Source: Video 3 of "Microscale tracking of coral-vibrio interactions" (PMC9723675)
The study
The authors keep 3-5 mm fragments of the reef coral Pocillopora damicornis in small flow chambers with controlled temperature, light and flow, expose them to the coral pathogen Vibrio coralliilyticus, and follow coral and bacteria by live microscopy.

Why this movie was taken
It is one of the bacterial challenge experiments; unchallenged fragments were the controls. Bacteria (strain YB2 expressing DsRed, about 10^8 cells/ml) flow in for 2 h, then the inflow is switched to filtered water. Single view, inverted fluorescence microscope, 4x. Cyan: DsRed-labelled bacteria. Red: chlorophyll of the algal symbionts. Coral GFP is described as green in the paper's figures but looks yellow in these frames. Grey to pinkish background: bright-field view, including the coral skeleton. The fragment carries several polyps joined by a tissue called coenosarc. The printed clock runs from about 1 min 46 s to 14 h 31 min; the exact start of inoculation on this clock is not stated. Methods give imaging every 15 min, but the file has more frames, so use the clock. Scale bar 200 µm.

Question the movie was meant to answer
Where do the bacteria go on the fragment over time, and how do the polyps and the tissue between them behave after the challenge?

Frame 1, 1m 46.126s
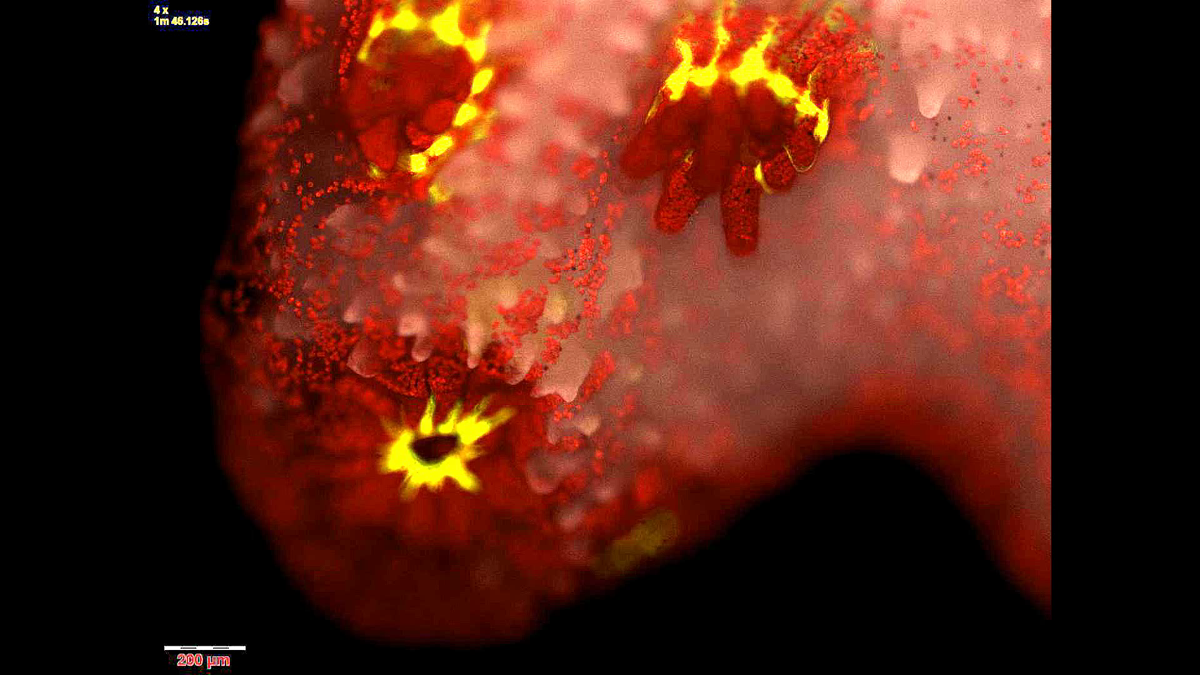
The fragment is a small colony: three polyps lie in view, joined by coenosarc, a thin living sheet over the aragonite skeleton whose blunt spines show between them. A blurred GFP patch on the fragment margin probably marks at least one more polyp out of focus. Each polyp feeds and expels waste through a single mouth ringed by tentacles. In corals, ciliated, mucus-coated ectoderm faces the water, while the gastrodermis beneath houses photosynthetic algae and lines a gut cavity shared through the coenosarc. A pathogen could therefore settle on the surface, catch in mucus or enter by a mouth. The challenge probes which of these routes *V. coralliilyticus* takes, and whether the coral contracts, sheds material or loses tissue.

At this point the colony looks alive and intact. One polyp holds several tentacles out, their chlorophyll signal showing dense algae. Its neighbour near the fragment edge looks more drawn in, and the lowest polyp faces us with a dark central opening, probably its mouth, encircled by radiating coral GFP. GFP is concentrated around the oral regions, whereas the coenosarc carries sparser, often individually resolved algae and shows no obvious tear. No DsRed signal stands out on tissue or in the surrounding water, so the bacteria have either not arrived or are too dilute to detect at 4x. This serves as the baseline for the fragment.

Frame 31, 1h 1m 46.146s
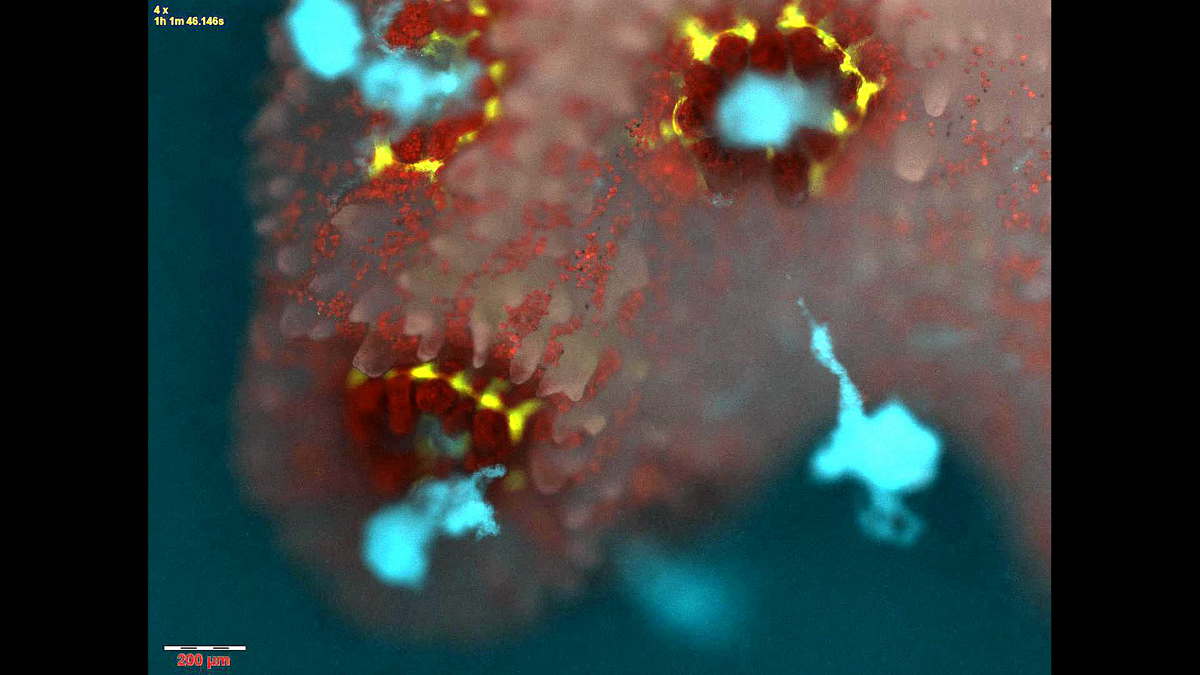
The polyps are gathering the arriving bacteria into clumps at their oral ends and, in at least one case, apparently passing them back out. DsRed in the water is first measurable at 16 min and rises several-fold by 46 min, showing that the inoculum has arrived. Wisps appear within all three tentacle rings by 16 min and become compact masses by 31 min. The coenosarc gains only faint patches, so this is not uniform settling. Cilia and sticky mucus probably concentrate the cells; in earlier daytime challenges of this coral, bacteria gathered in the pharynx after about 30 min and were then expelled in mucus (PMC6462045).

At the lowest polyp, the central mass shrinks as a clump appears just outside the ring at 46 min, which suggests expulsion. A blurred DsRed cloud also brightens beside the GFP patch on the fragment margin, so a hidden polyp may be doing the same. By 1 h the edge polyp has a second clump beside it, and a large stringy mass, probably mucus-bound and of unseen origin, hangs near the margin.

The lowest polyp has opened its tentacle ring, so its earlier dark opening was perhaps the aperture of a contracted polyp, not the mouth. The tentacles of the most extended polyp are now shorter and drawn into a ring. No tissue tear is evident.

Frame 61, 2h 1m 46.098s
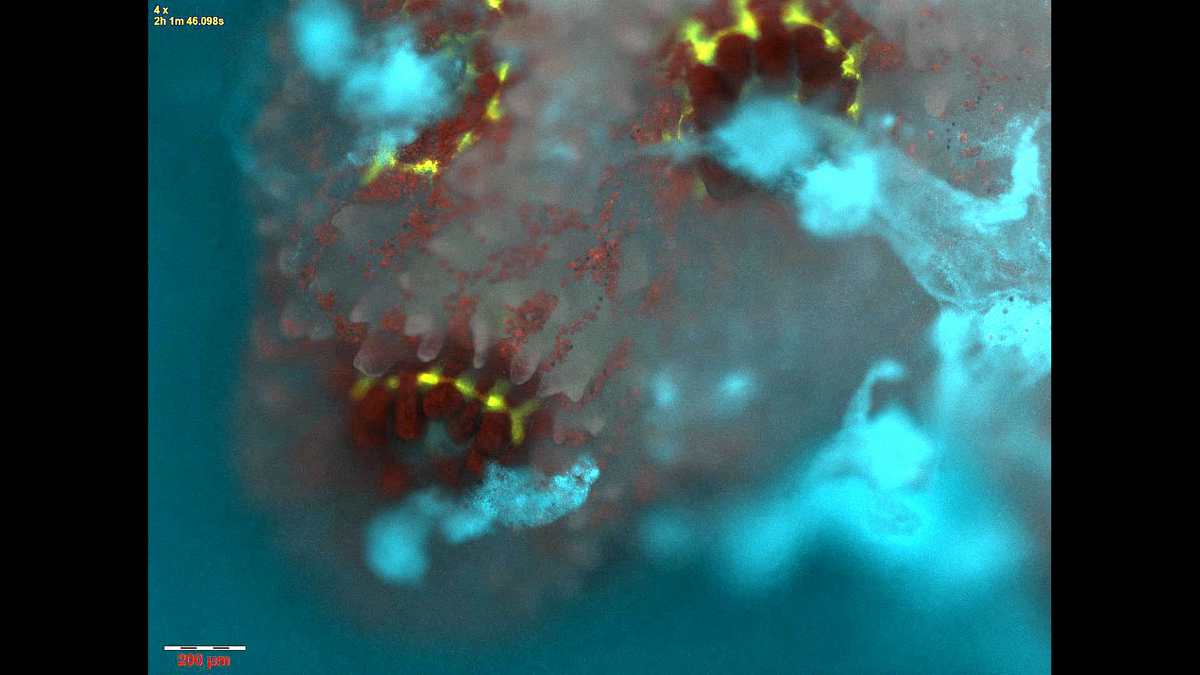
The coral is now binding the bacteria into mucus-like strands and sheets, which apparently carry clumps away from the mouths. At the formerly most extended polyp, the DsRed mass sits inside the tentacle ring at 1 h 16 min, bulges toward its rim at 1 h 31 min and spills over it by 1 h 46 min. By 2 h it joins a bacteria-laden sheet trailing over the coenosarc. The polyp may be ejecting it, but flow pulling on the attached mucus could also drag it out.

At the lowest polyp, strands reach back across the ring before a granular band lies outside it at 2 h, so clearance looks repeated rather than one-way. The edge polyp keeps its clumps. The mass at the fragment margin stays put and gathers strands, as an anchored mucus trap would.

The coenosarc shows no clear tear or dense colonization. Its fainter chlorophyll signal probably reflects overlying haze, since DsRed in the water is still rising, and is not evidence of algal loss.

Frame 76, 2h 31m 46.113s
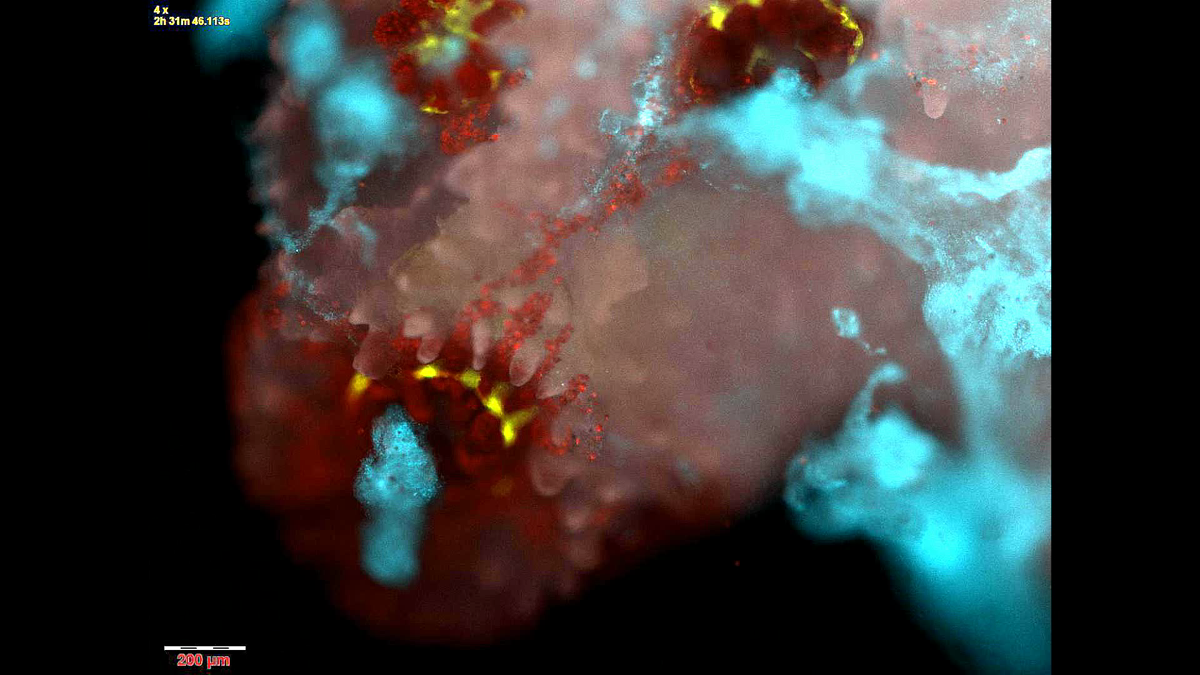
The coral now keeps the bacteria it has bound while the free ones wash away, and its coenosarc may be starting to fail. DsRed in the water falls by 2 h 16 min and is essentially gone by 2 h 31 min, as the switch to filtered water predicts, but the sheets and clumps persist. The lowest polyp's band pivots back toward the ring around a fixed lower end, so it is tethered rather than cleared. The edge polyp's main clump now lies beside its ring.

Between 2 h 16 and 2 h 31 min, scattered algae disappear from the coenosarc between the edge and lowest polyps, leaving pale, jagged-edged areas and a narrow algal band running toward the third polyp. With the haze gone, algae there should be easier to see, so the tissue has probably torn or retracted; a focus change could contribute. The edge polyp also contracts into a compact cluster. Tissue contraction might pull the sheet apart, perhaps aided by bacterial toxins or proteases, but this movie cannot separate them.

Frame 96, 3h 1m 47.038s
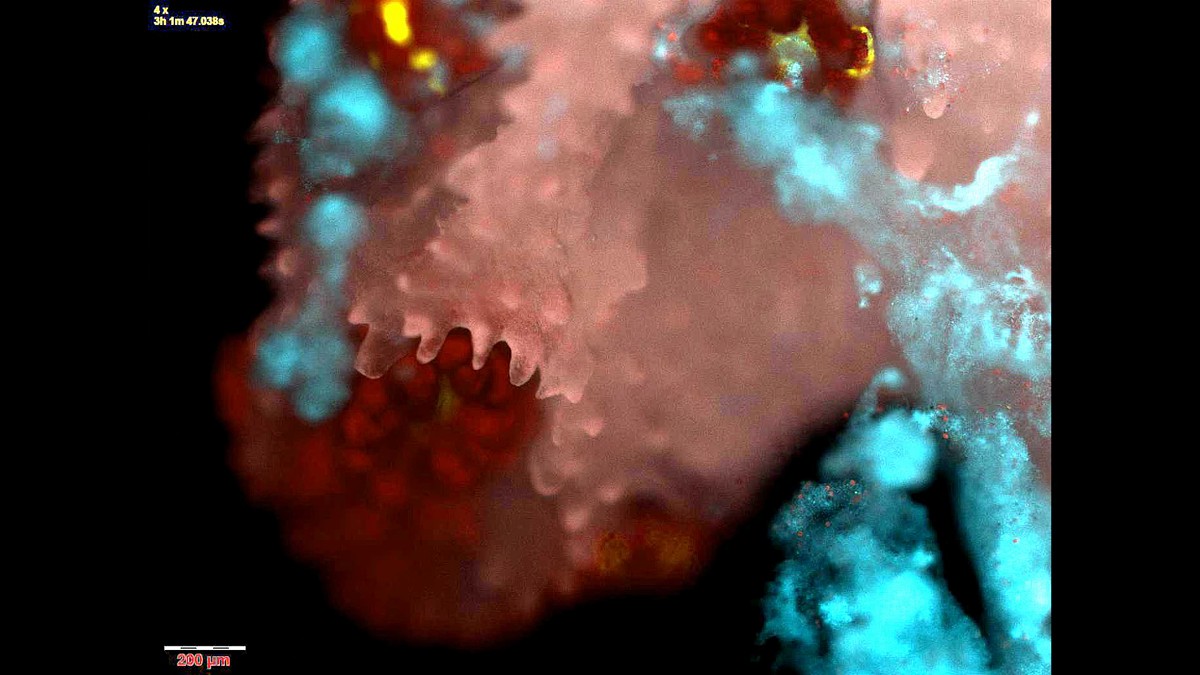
The coral loses its last visible connecting tissue between the lowest and third polyps. By 2 h 46 min the algal band joining them has gone, along with the bacteria-laden strand at its upper end, and skeletal spines stand sharply exposed. Spines in focus without algae over them make a focus change a poor explanation and strengthen the case for coenosarc tearing or retraction. Little more is lost there by 3 h, so that break was quick.

The polyps persist as separate, algae-rich islands. The lowest pulls into a tight rosette, its GFP arc reduced to a faint centre, and its tethered clump leaves the ring; it was either shed or joined the clumps now beside it. The third draws inward, with DsRed again at its centre.

The marginal mucus-like mass reorganizes and now holds chlorophyll-bearing particles, probably algae or tissue fragments shed by the coral, though their source is unseen. Contraction, toxins or proteases could each have broken the sheet. DsRed remains mostly in mucus-like material rather than on the newly bared skeleton, which argues against dense local colonization as the cause.

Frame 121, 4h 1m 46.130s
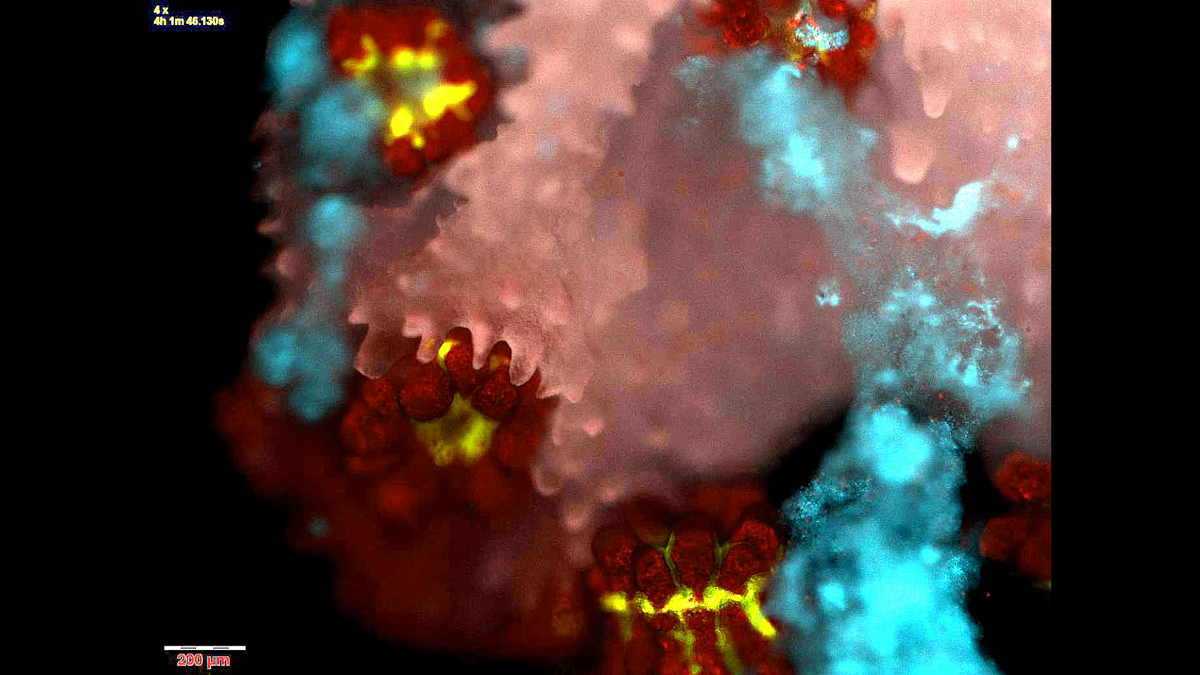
The polyps stay active after losing the visible coenosarc between them, reopening rather than remaining clenched. The lowest separates its tentacles and spreads its GFP-marked centre, while the edge polyp moves farther into view and opens. Muscle relaxation and refilling of the gut cavity could drive this, although displacement of loosened polyps may contribute.

At least two more polyps emerge at the fragment margin. One rises from the place where a blurred GFP patch had marked a hidden polyp: it is a GFP-streaked column by 3 h 16 min and comes sharply into view at 3 h 46 min, with clustered tentacles above a GFP-marked rim. Bending into focus fits this change; detachment is unproven. Another shows its tentacles on the far side of the bacterial mass by 3 h 31 min. Neither newcomer carries an obvious DsRed coat.

By 3 h 31 min the trailing mucus-like strand folds into the marginal mass, which stays bacteria-laden despite clean inflow. DsRed also remains at the third polyp's centre, so clearance is incomplete. The bared skeleton shows neither tissue recovery nor dense bacterial settlement. Out-of-focus chlorophyll still covers the fragment tip below the lowest polyp, so some tissue probably remains there.

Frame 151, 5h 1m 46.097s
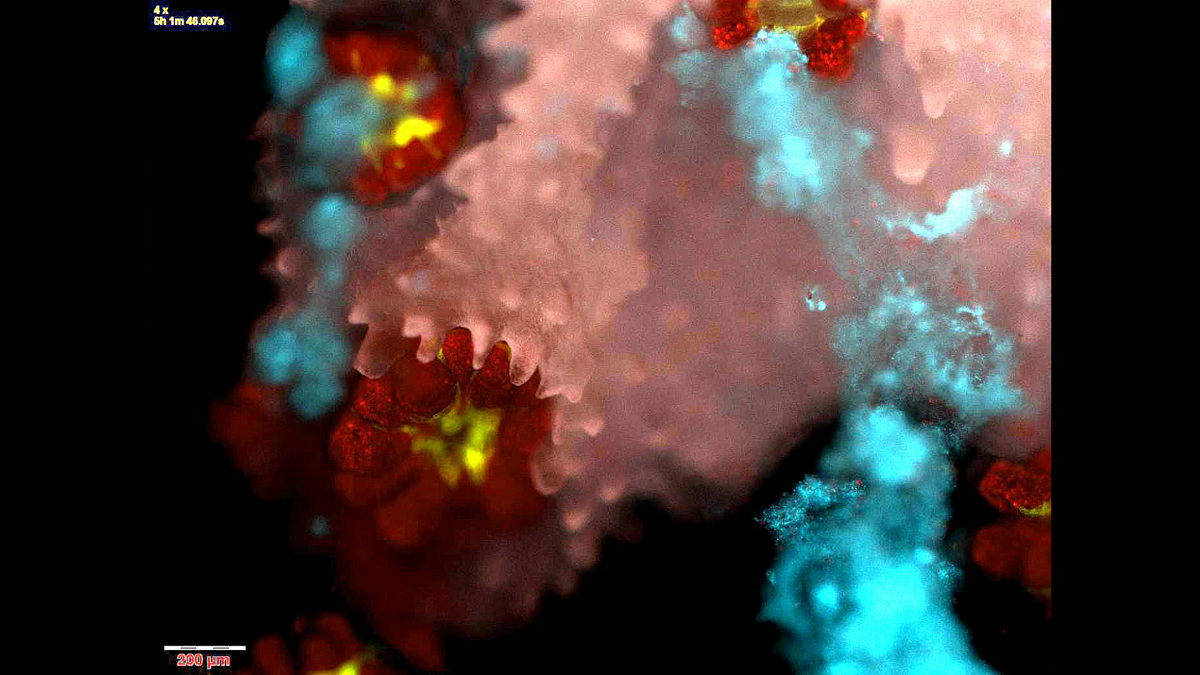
The polyps are now moving independently of one another, and more tissue goes with them. The GFP-rimmed polyp at the fragment margin holds its place with only a slight shift until 4 h 31 min, then is gone by 4 h 46 min, while the bacteria-laden mass beside it barely moves. In the same step much of the blurred, algae-bearing tissue between it and the fragment tip disappears and skeletal spines show along the rim, so loss of connecting tissue probably continues there. The polyp probably bent away or came loose, rather than being dragged off with the mucus. A tentacled polyp appears farther along the margin at 4 h 46 min and shows GFP by 5 h; it could be the same animal. *P. damicornis* is known to release living polyps under stress after they withdraw from the coenosarc (bail-out; PMC5580424), but release is not seen here.

The third polyp at last clears its centre: DsRed shifts to the ring's outer side by 4 h 46 min, uncovering a GFP-bearing disc. Expulsion or the polyp turning beneath its tethered mucus would both fit. The lowest polyp spreads its tentacles further, showing continued muscle activity. The bared skeleton gains no obvious bacterial cover.

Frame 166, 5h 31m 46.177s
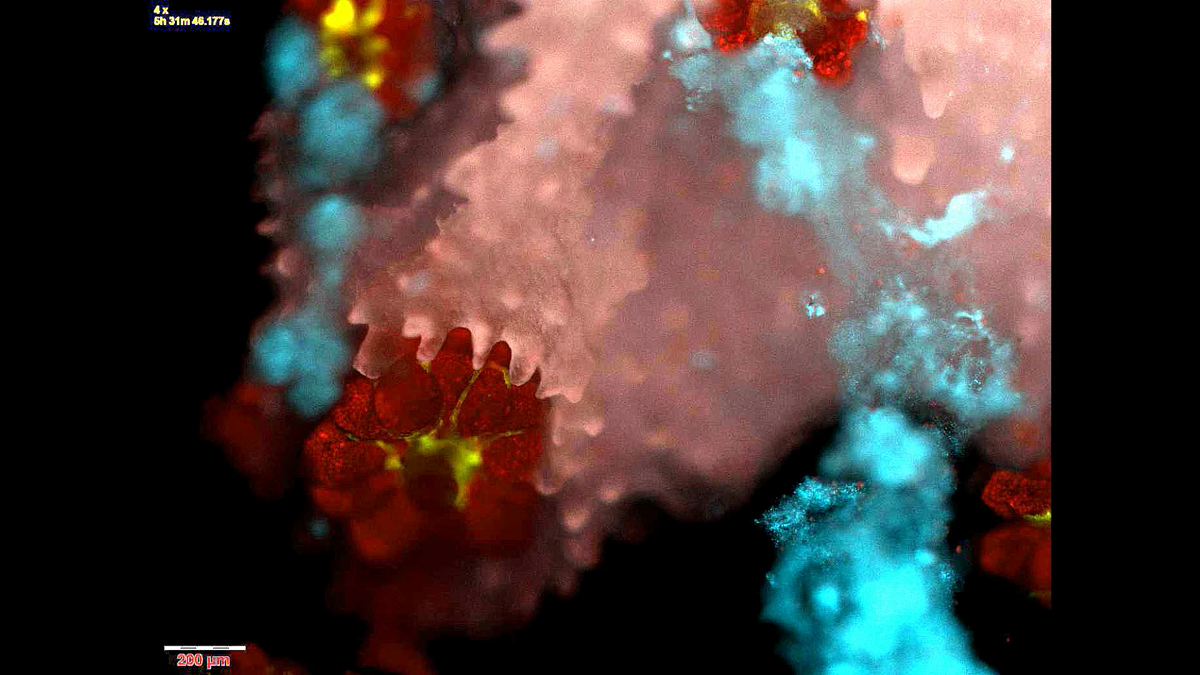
The edge polyp shifts without its bacterial clumps, so little or nothing now ties the two together. Between 5 h 1 and 5 h 16 min the polyp moves about half its own width toward the margin, uncovering skeleton, and stays there, while the DsRed clumps barely move. These clumps are therefore held by something other than the polyp, perhaps mucus stuck to the skeleton or to the chamber wall. Such a large shift with no visible coenosarc around it fits either a bending column or a polyp loosened from its cup; detachment itself is not seen.

The lowest polyp broadens from about 530 to 600 µm as its tentacles swell and press together, with thin GFP-marked lines sharpening between their bases by 5 h 31 min. Fluid refilling its cavity would explain this, and argues that its body wall still holds pressure. A blurred, rounded structure, perhaps a tentacle, now covers part of its GFP centre. The lower marginal polyp largely withdraws from view, while the main mucus-bound bacteria persist with no obvious new growth on bare skeleton.

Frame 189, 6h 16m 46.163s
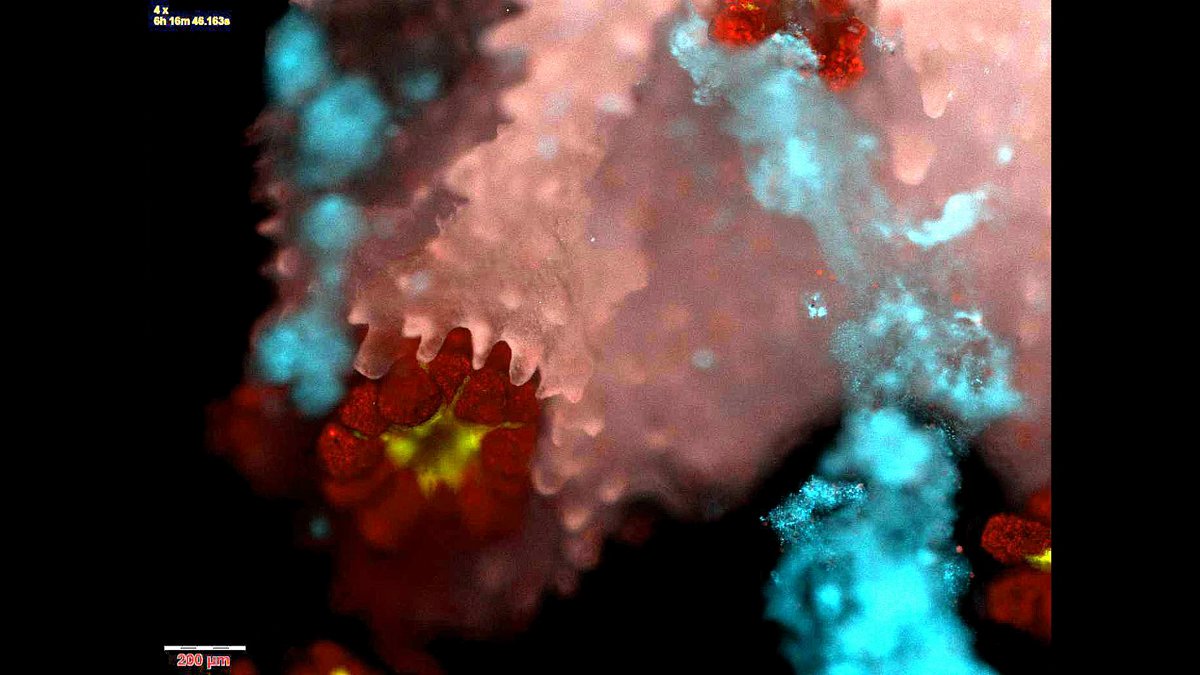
The edge polyp leaves its cup and its bacteria stay behind. By 5 h 46 min it has slid outward past its DsRed clumps to beyond the skeleton's edge, and it is out of view by 6 h 1 min. Where it sat there is now a dark hollow, probably its empty cup, with almost no chlorophyll. Attached polyps can swing widely, but an emptied cup fits a detached one better, as in bail-out. It exits the field, however, so free release is not shown.

The third polyp loses its GFP-bearing disc from view by 6 h 16 min, leaving mainly two algae-rich lobes; it could have contracted or tilted, or be losing tissue, since its mucus sheet hardly moves. The lowest polyp uncovers its GFP centre by 5 h 46 min, then draws its outline in slightly while the disc widens around a dim centre, possibly the mouth. It still looks whole and active.

The DsRed clump beside the lowest polyp brightens by about a quarter between 5 h 31 and 6 h 16 min although no bacteria are flowing in, so the cells there are probably multiplying, though compaction could contribute. On bare skeleton only a few fixed DsRed points show.

